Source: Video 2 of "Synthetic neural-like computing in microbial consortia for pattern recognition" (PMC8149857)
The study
The authors engineer E. coli "sender" and "receiver" strains that communicate by a diffusible quorum-sensing molecule, and test whether the mixed population can classify patterns of chemical inputs, like a perceptron. Most experiments mix the cells in multiwell plates; as an alternative they built a fluidic device with three wells joined by a channel, meant to keep senders (two side wells) and receivers (centre well) spatially apart.

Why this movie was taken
It is one of two recordings made after a cell solution was loaded into one well of the device; here well 3, in the other movie well 1. The frames are greyscale with no fluorescent marker shown. The field is probably the channel near well 3, but its exact position is not stated. Strain (probably E. coli 10-beta), inducer and imaging mode are not given for this movie. The printed clock runs from 20 to 370 min after the start of incubation, 36 frames, about 10 min apart. No scale bar.

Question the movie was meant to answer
Where in the field are bacteria found over time after loading one well, and does their distribution change?

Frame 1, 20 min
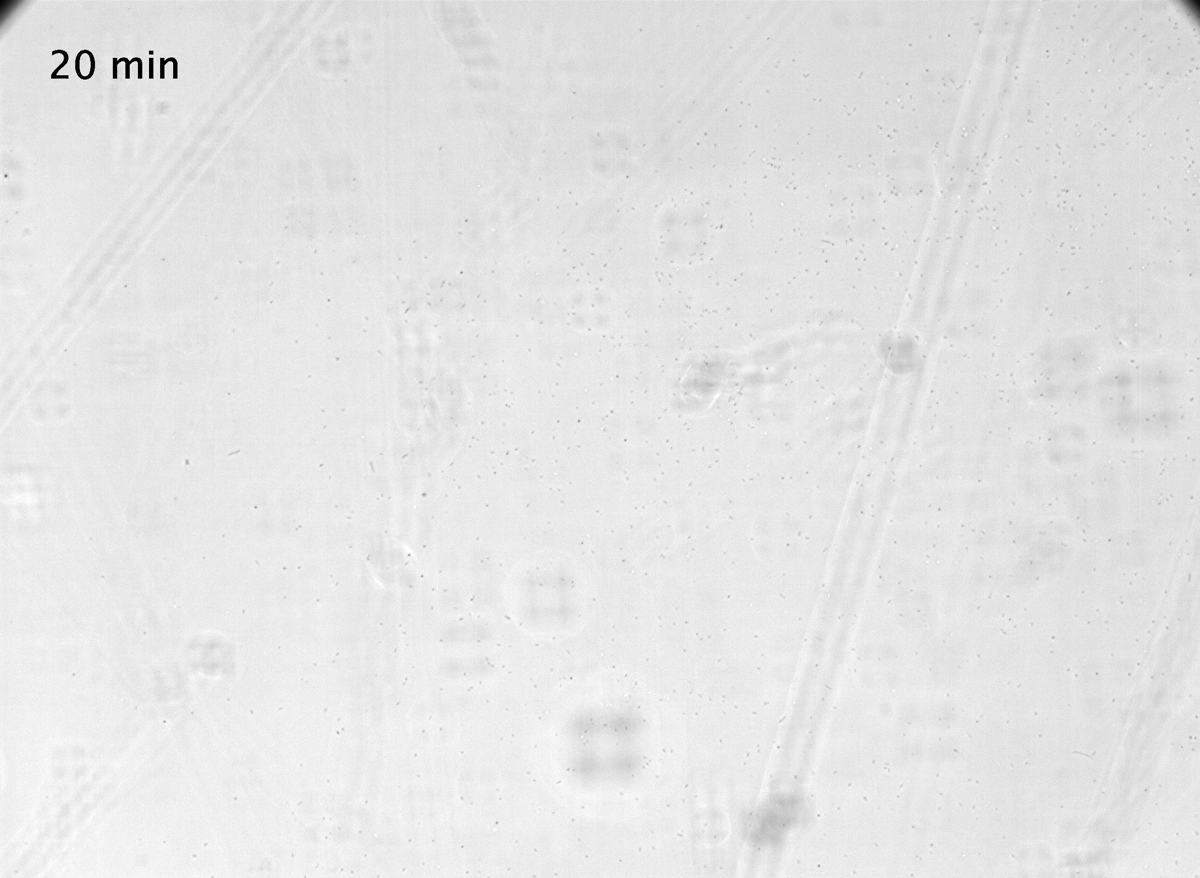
The system is a suspension of bacteria, probably *E. coli* 10-beta, in a device whose three wells share one channel. In the full design, senders make a small quorum-sensing molecule that crosses membranes and diffuses through the medium to receivers, where it switches on gene expression. Spatial separation works only if the signal travels while the cells mostly stay put. Unpropelled bacteria diffuse roughly a thousand times more slowly than such a molecule, but flow, swimming or growth could still carry them along the channel. This movie tests that cell side alone, since no signal or reporter is visible.

At 20 min the population is sparse and made up mostly of separate cells, seen unstained as tiny dots and short rods, with an occasional longer cell or end-to-end pair that may be dividing. Their distribution is already uneven: cells are most numerous toward one side, especially one upper corner, and thin out across the field to very few on the far side. That side probably faces loaded well 3, with loading flow having carried cells in, though one frame cannot show their route. There are no obvious microcolonies or dense film. The broad bands and blurred patches are probably device marks, not biofilm.

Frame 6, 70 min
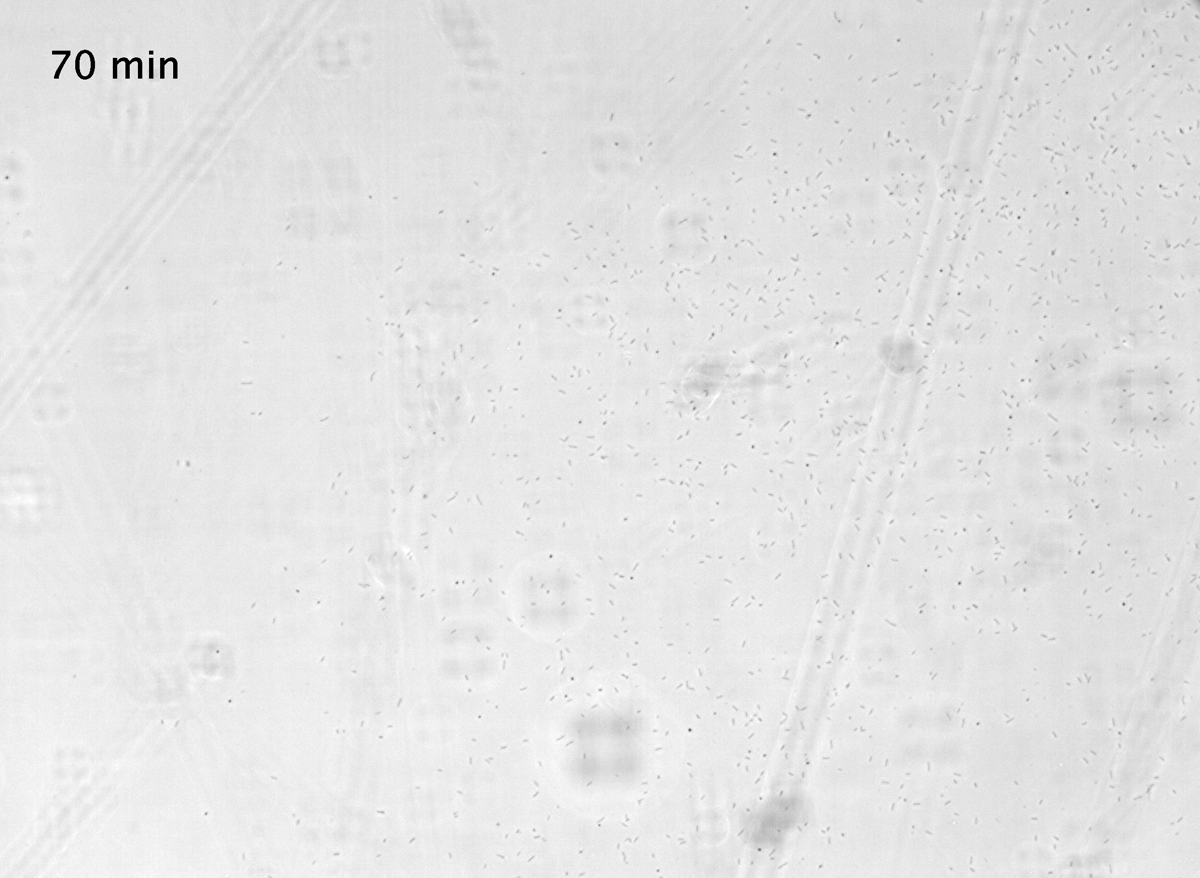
The bacteria are probably leaving lag phase: after dilution into fresh medium, they rebuild ribosomes and metabolic enzymes, then enlarge before dividing often. The tiny dots and short rods of 20 min become distinctly longer, thicker rods, gradually at first and clearly from about 50 min, and by 70 min some lie in end-to-end or bent pairs that look like recent or imminent divisions. Settling onto the imaged surface or better focus could also sharpen and enlarge the cells, so not all of this need be growth. The scattered round, dark cells may be rods seen end-on.

The population still favours the side where it began, and the far side remains nearly empty. More cells are visible on the crowded side, but division, settling and arrival from the well could each add them. No advancing front appears, so over 50 min there is little sign of swimming or flow spreading cells across the field.

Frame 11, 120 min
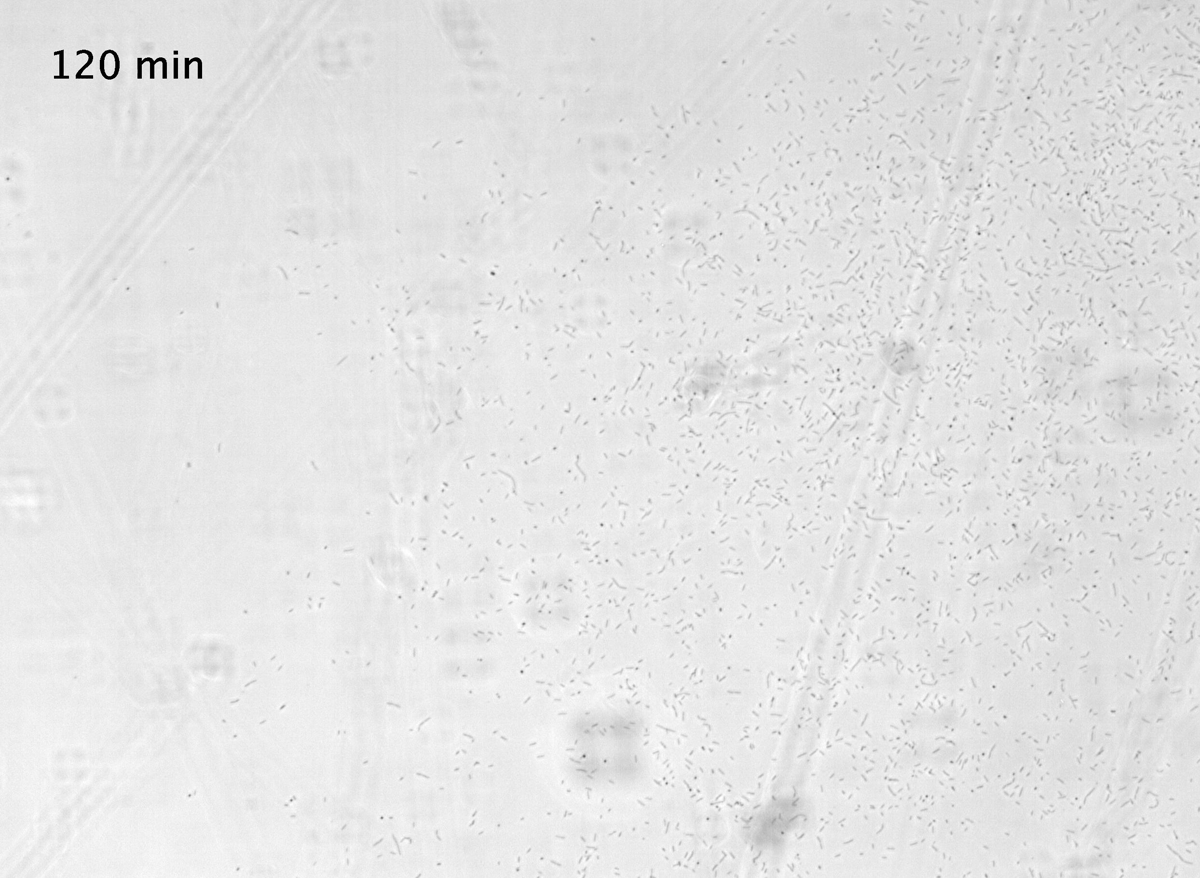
The population has probably entered exponential growth: ribosome-rich cells now elongate and divide repeatedly, so numbers compound. Between 70 and 120 min the crowded side gains about two and a half times as many visible cells, a doubling roughly every 40 min if division alone supplied them. Many rods lie in end-to-end or bent chains, which suggest daughters that have divided, or are dividing, but not yet separated.

The gain shrinks toward the margin, to less than twofold partway out and almost nothing in the outermost populated strip. Equal division everywhere would multiply all regions by the same factor, so the crowd is probably also receiving cells from the well side, or the margin is losing its daughters. In the companion recording, a nearly cell-free field beside well 1 fills from the well edge between about 95 and 145 min, so a loaded well can export cells on this timescale.

Most rods at the sparse margin have moved after 10 min, so many are loose, shifted by Brownian motion or weak currents; a minority keep their place and are probably attached. That looseness may explain the lack of compact microcolonies. A few dark round bodies stay fixed without elongating, so those are more likely debris or stuck, non-growing cells than end-on rods. The margin itself barely advances and the far side stays nearly empty.

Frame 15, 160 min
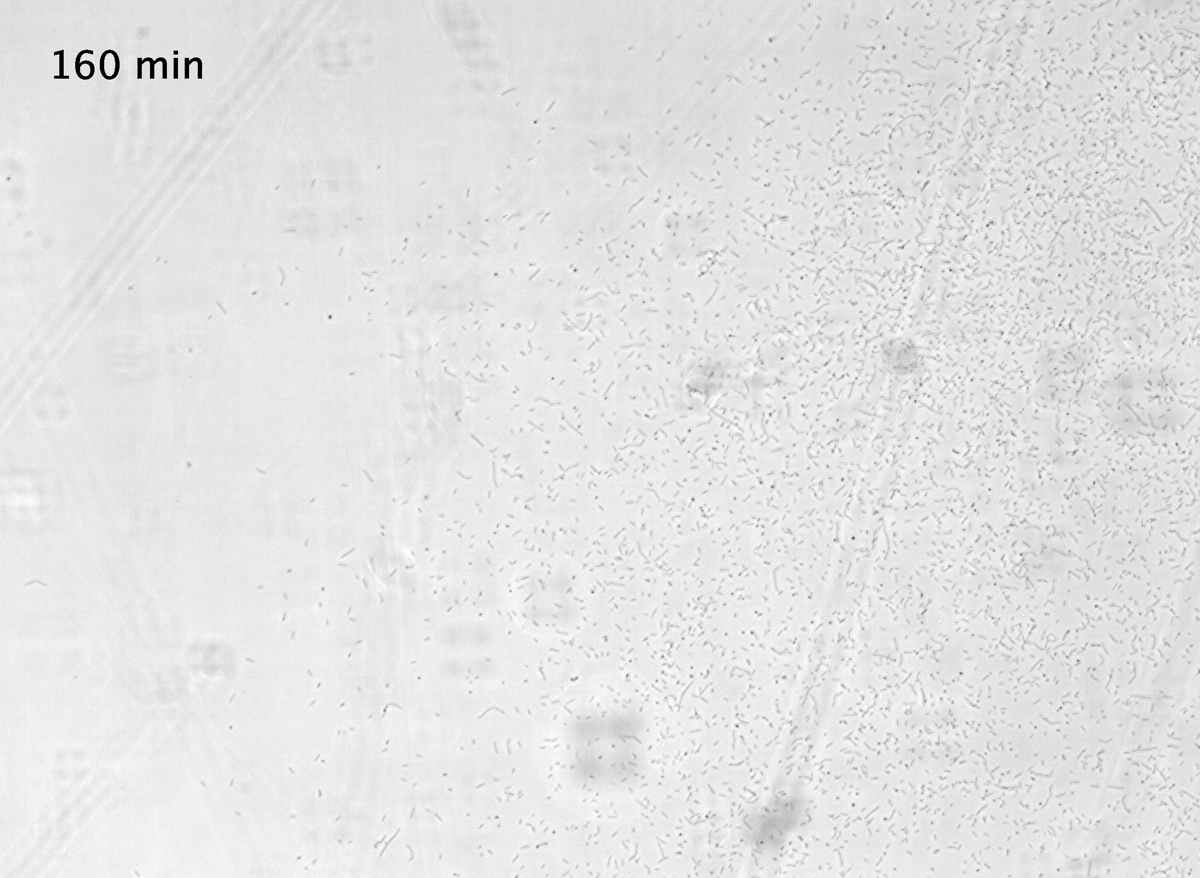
The population keeps multiplying where it already lives, but more slowly. Rods fill more of the gaps on the crowded side, where visible cells and the area they cover rise by about 40 to 70% from 120 to 160 min. Cells look especially crowded at 140 min and then appear to thin again by 150 min; that brief peak is a sharper focus, not a burst of division. The overall gain is smaller than the roughly threefold or fourfold rise expected from 20–25 min doublings, typical of *E. coli* in rich medium at 37 °C. Growth is probably slower here, or many daughters drift out of the imaged layer; overlapping cells also hide some of the gain. End-to-end and bent chains persist among short single rods, consistent with continuing division and delayed separation, and most cells remain dispersed rather than in microcolonies.

At the sparse margin, cell numbers hardly change, and only a few isolated rods lie farther out. Most differ from frame to frame, so they are probably loose cells scattered by Brownian motion, weak currents or occasional swimming. One bent rod there stays in place and lengthens by roughly a third over 40 min, so a probably attached cell at the edge is growing, though slowly. This is slight leakage, not an advancing front: the steep density gradient remains.

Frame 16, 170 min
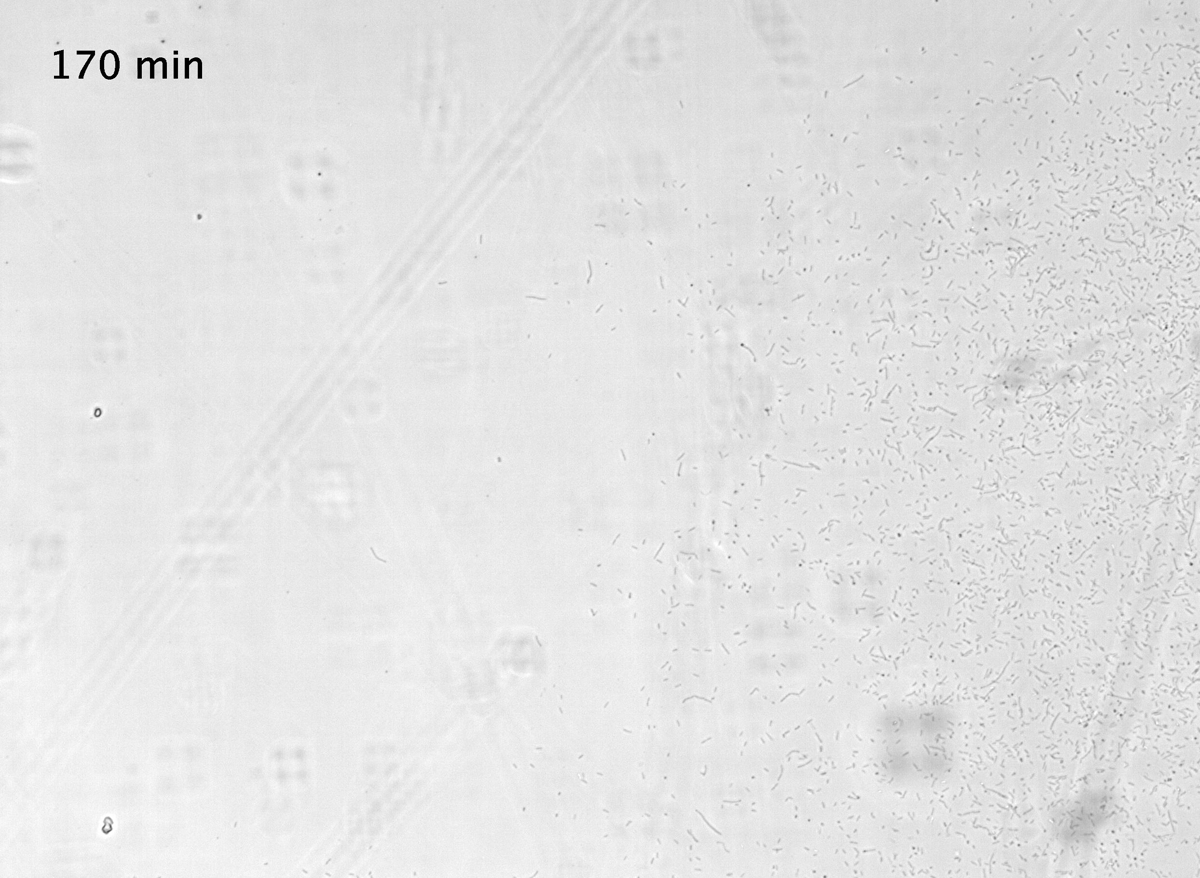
The bacterial population has not retreated: the field of view shifted along the device, and device marks and cell margin moved across it together. Measured against those marks, the margin holds roughly its earlier place, and the cells beside it are about as dense as at 160 min. One more division round may be under way, but 10 min is too short to show a clear gain.

The shift exposes a further stretch away from the crowd, almost free of rods and holding mainly a few dots and ring-like bodies, probably debris or bubbles. Growth has therefore not been matched by long-range spread, although cells out of focus could be missed.

Near the margin, single rods and several long or bent chains are present, consistent with continuing elongation and delayed separation. Several dark round bodies keep their place relative to the marks, supporting their reading as stuck, non-growing objects, while some rods have moved, as expected of loose cells.

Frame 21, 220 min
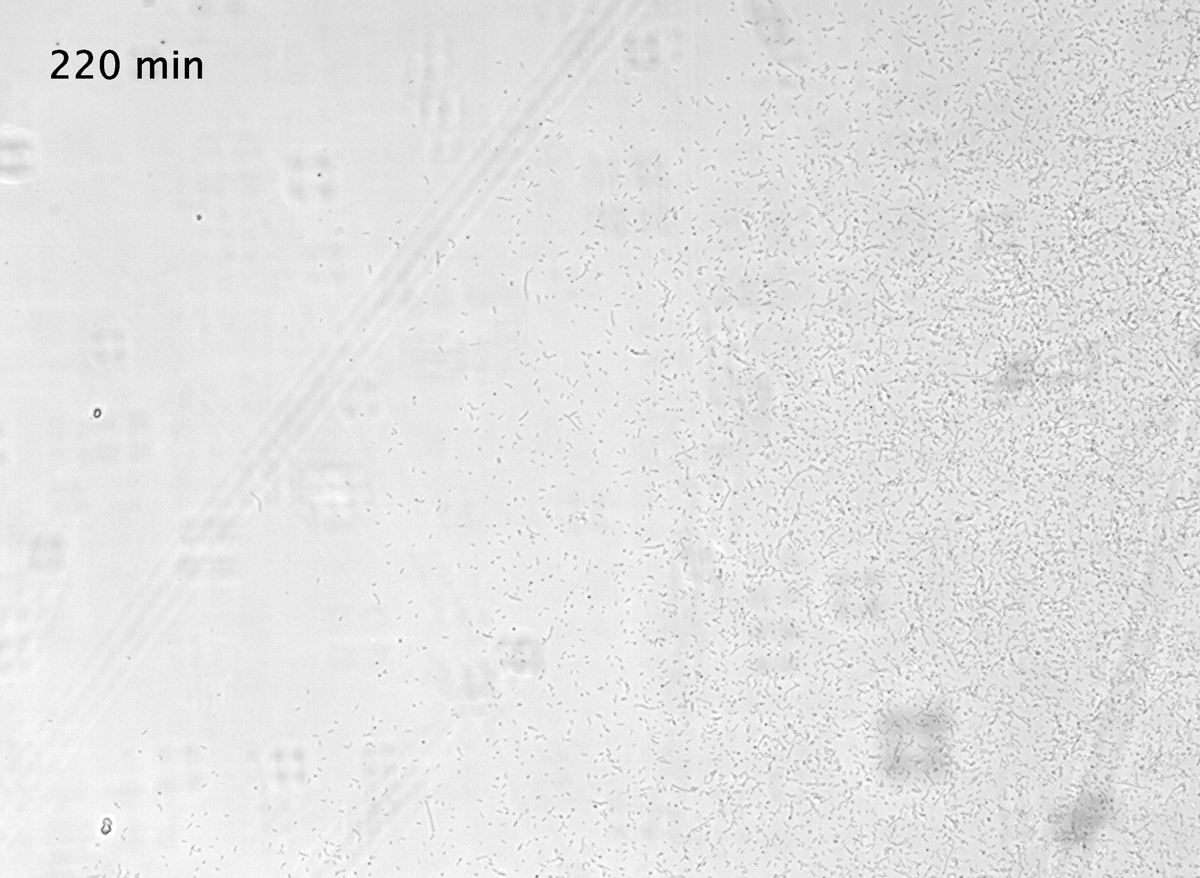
The population is now both thickening and spreading. Rods fill in the crowded side step by step, with packing clearly tighter from about 190–200 min, so division probably continues. The margin also moves outward, most obviously by 210–220 min: scattered cells now occupy a broad strip that was almost bare at 170 min, and some reach the diagonal device mark. The field stayed still this time, so this is a real redistribution, and the earlier picture of a margin that barely moves no longer holds.

The strip gains more than tenfold in 50 min, whereas even 20-min doublings would give only five- or sixfold. Most of its new cells have therefore probably come in from the crowded side, or from another depth, rather than descending from the few residents. Density still falls smoothly away from the crowd, so Brownian scatter, slow currents and weak swimming all remain possible, and 10 min sampling cannot separate them.

Many rods near the edge look shorter than before. They may be newly divided or slowing as nutrients fall, or short single cells may simply travel farther than long chains; focus could contribute. Some long chains persist, including one that holds its place as the strip fills around it and is probably attached. The farthest region still holds mainly the same stuck bodies, so separation is eroding but not lost.

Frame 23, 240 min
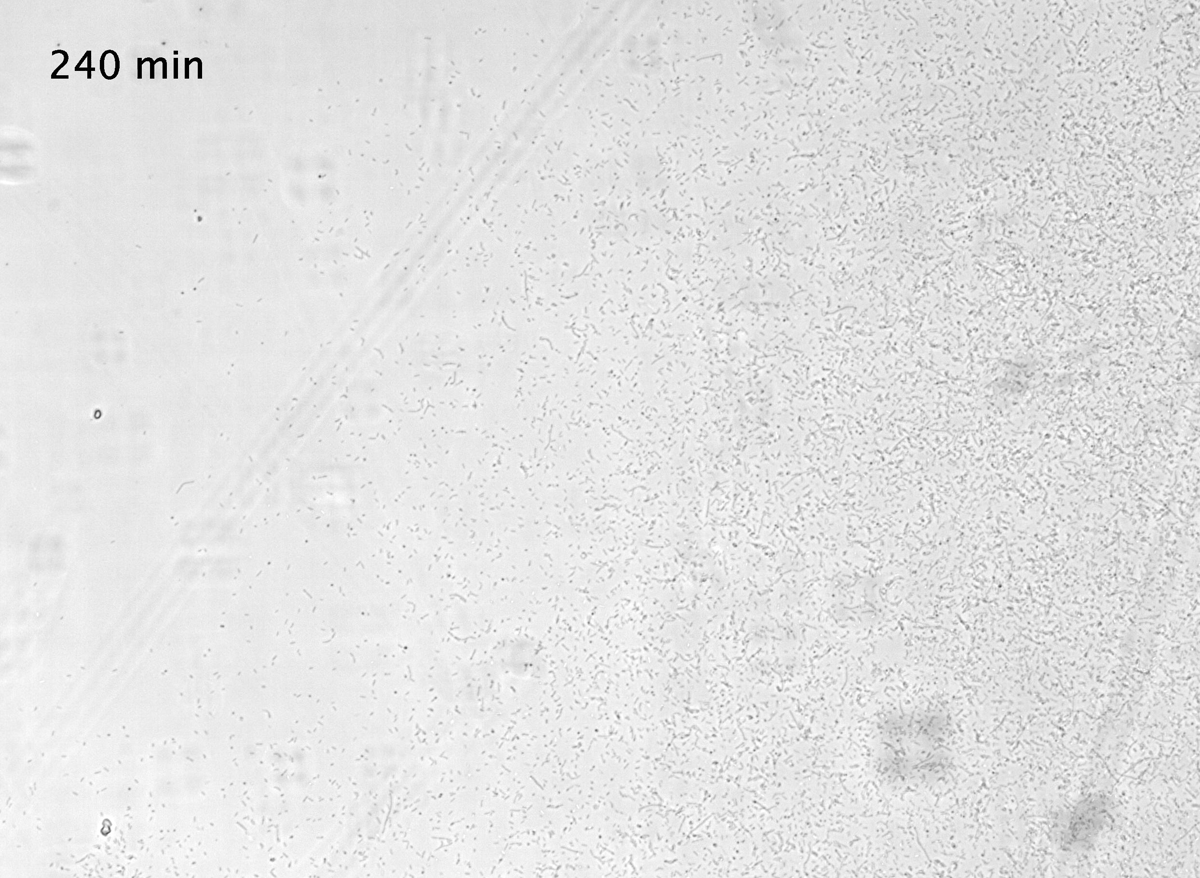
The bacterial population keeps spreading faster than division alone can explain. Cells thicken the outer strip through 230 min, and the number beyond the diagonal device mark rises about sixfold in 20 min. These newcomers are most numerous beyond the upper part of the mark; cells also thicken around the paired ring-like body, near the mark's lower end, where few were visible at 220 min. Twenty minutes allows about one doubling, so most of them probably arrived from the crowded side or from another depth.

Outward drift is a likely contributor. What appears to be one long chain, nearest the leading part of the margin, moves outward in both 10-min steps, three or four times its own length in all, turning as it goes. Two other long chains, one higher and one lower along the margin, also shift outward between 230 and 240 min. Brownian steps should point either way, so this shared direction favours a weak current along much of the margin, although three chains, matched only by shape, are few. A further chain stays in place, but has done so since 200 min and is probably attached. Occasional swimming remains possible.

The innermost crowd barely gains in visible cells, with rods and chains still present, though crowding hides some. The gradient persists, but cells now reach much of the formerly empty region.

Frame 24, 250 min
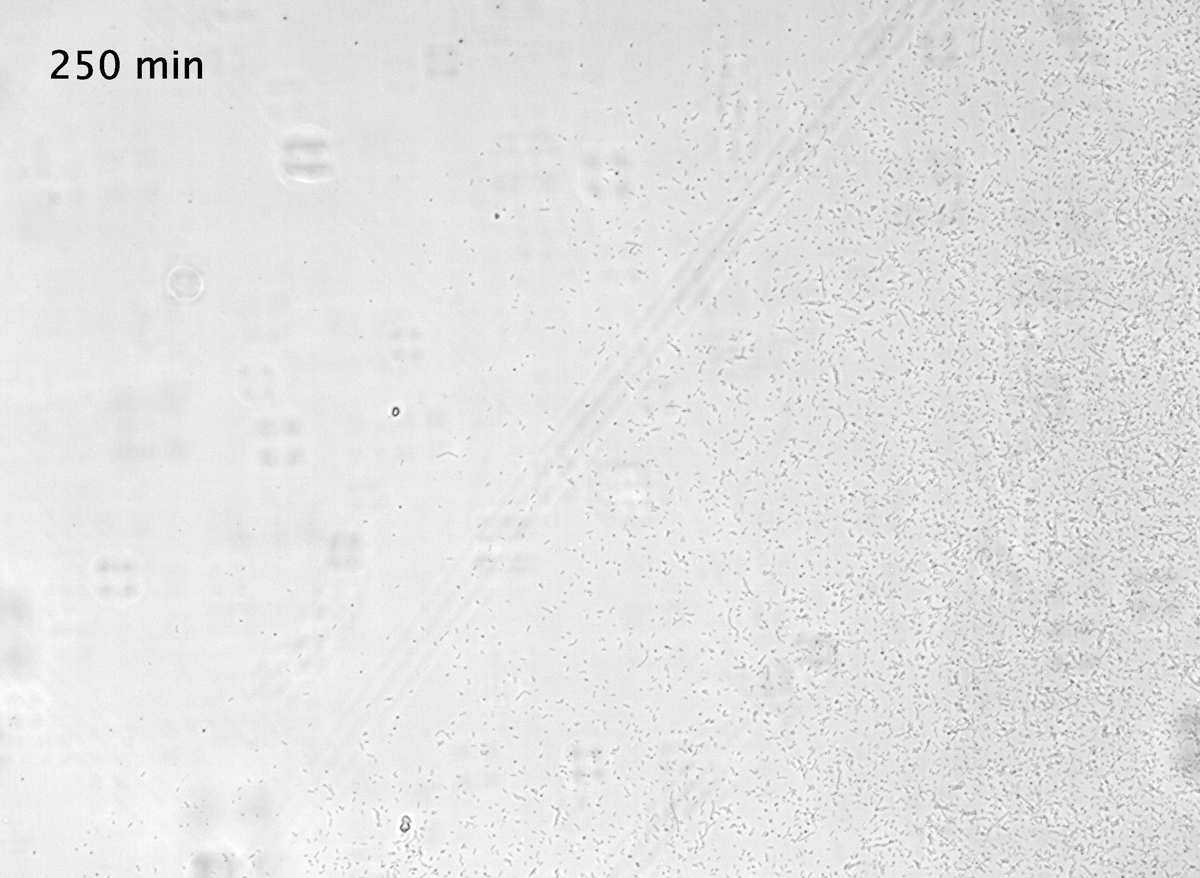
The bacteria keep spreading outward at speed, and the apparent thinning of the crowd is not cell loss: the field shifted along the device again, as at 170 min, carrying the ring-like bodies and diagonal mark together. Measured against those landmarks, the crowded side keeps about the same density, while rods beyond the upper half of the diagonal mark increase by about 80% in 10 min. Division could not nearly double them so fast, so most have moved in.

What looks like the same leading long chain has moved farther outward past the single ring-like body's side of the mark, its third such step, again turning. The upper and lower chains followed at 240 min also appear farther out, by about one chain length. That persistence in several places favours slow outward drift over purely random Brownian motion, though swimming by other cells is not excluded.

The newly exposed stretch is almost free of rods except for scattered cells beyond the paired ring-like body, so the leading cells had already passed the earlier view's edge there. The population still has a steep gradient, with a ragged, uneven front.

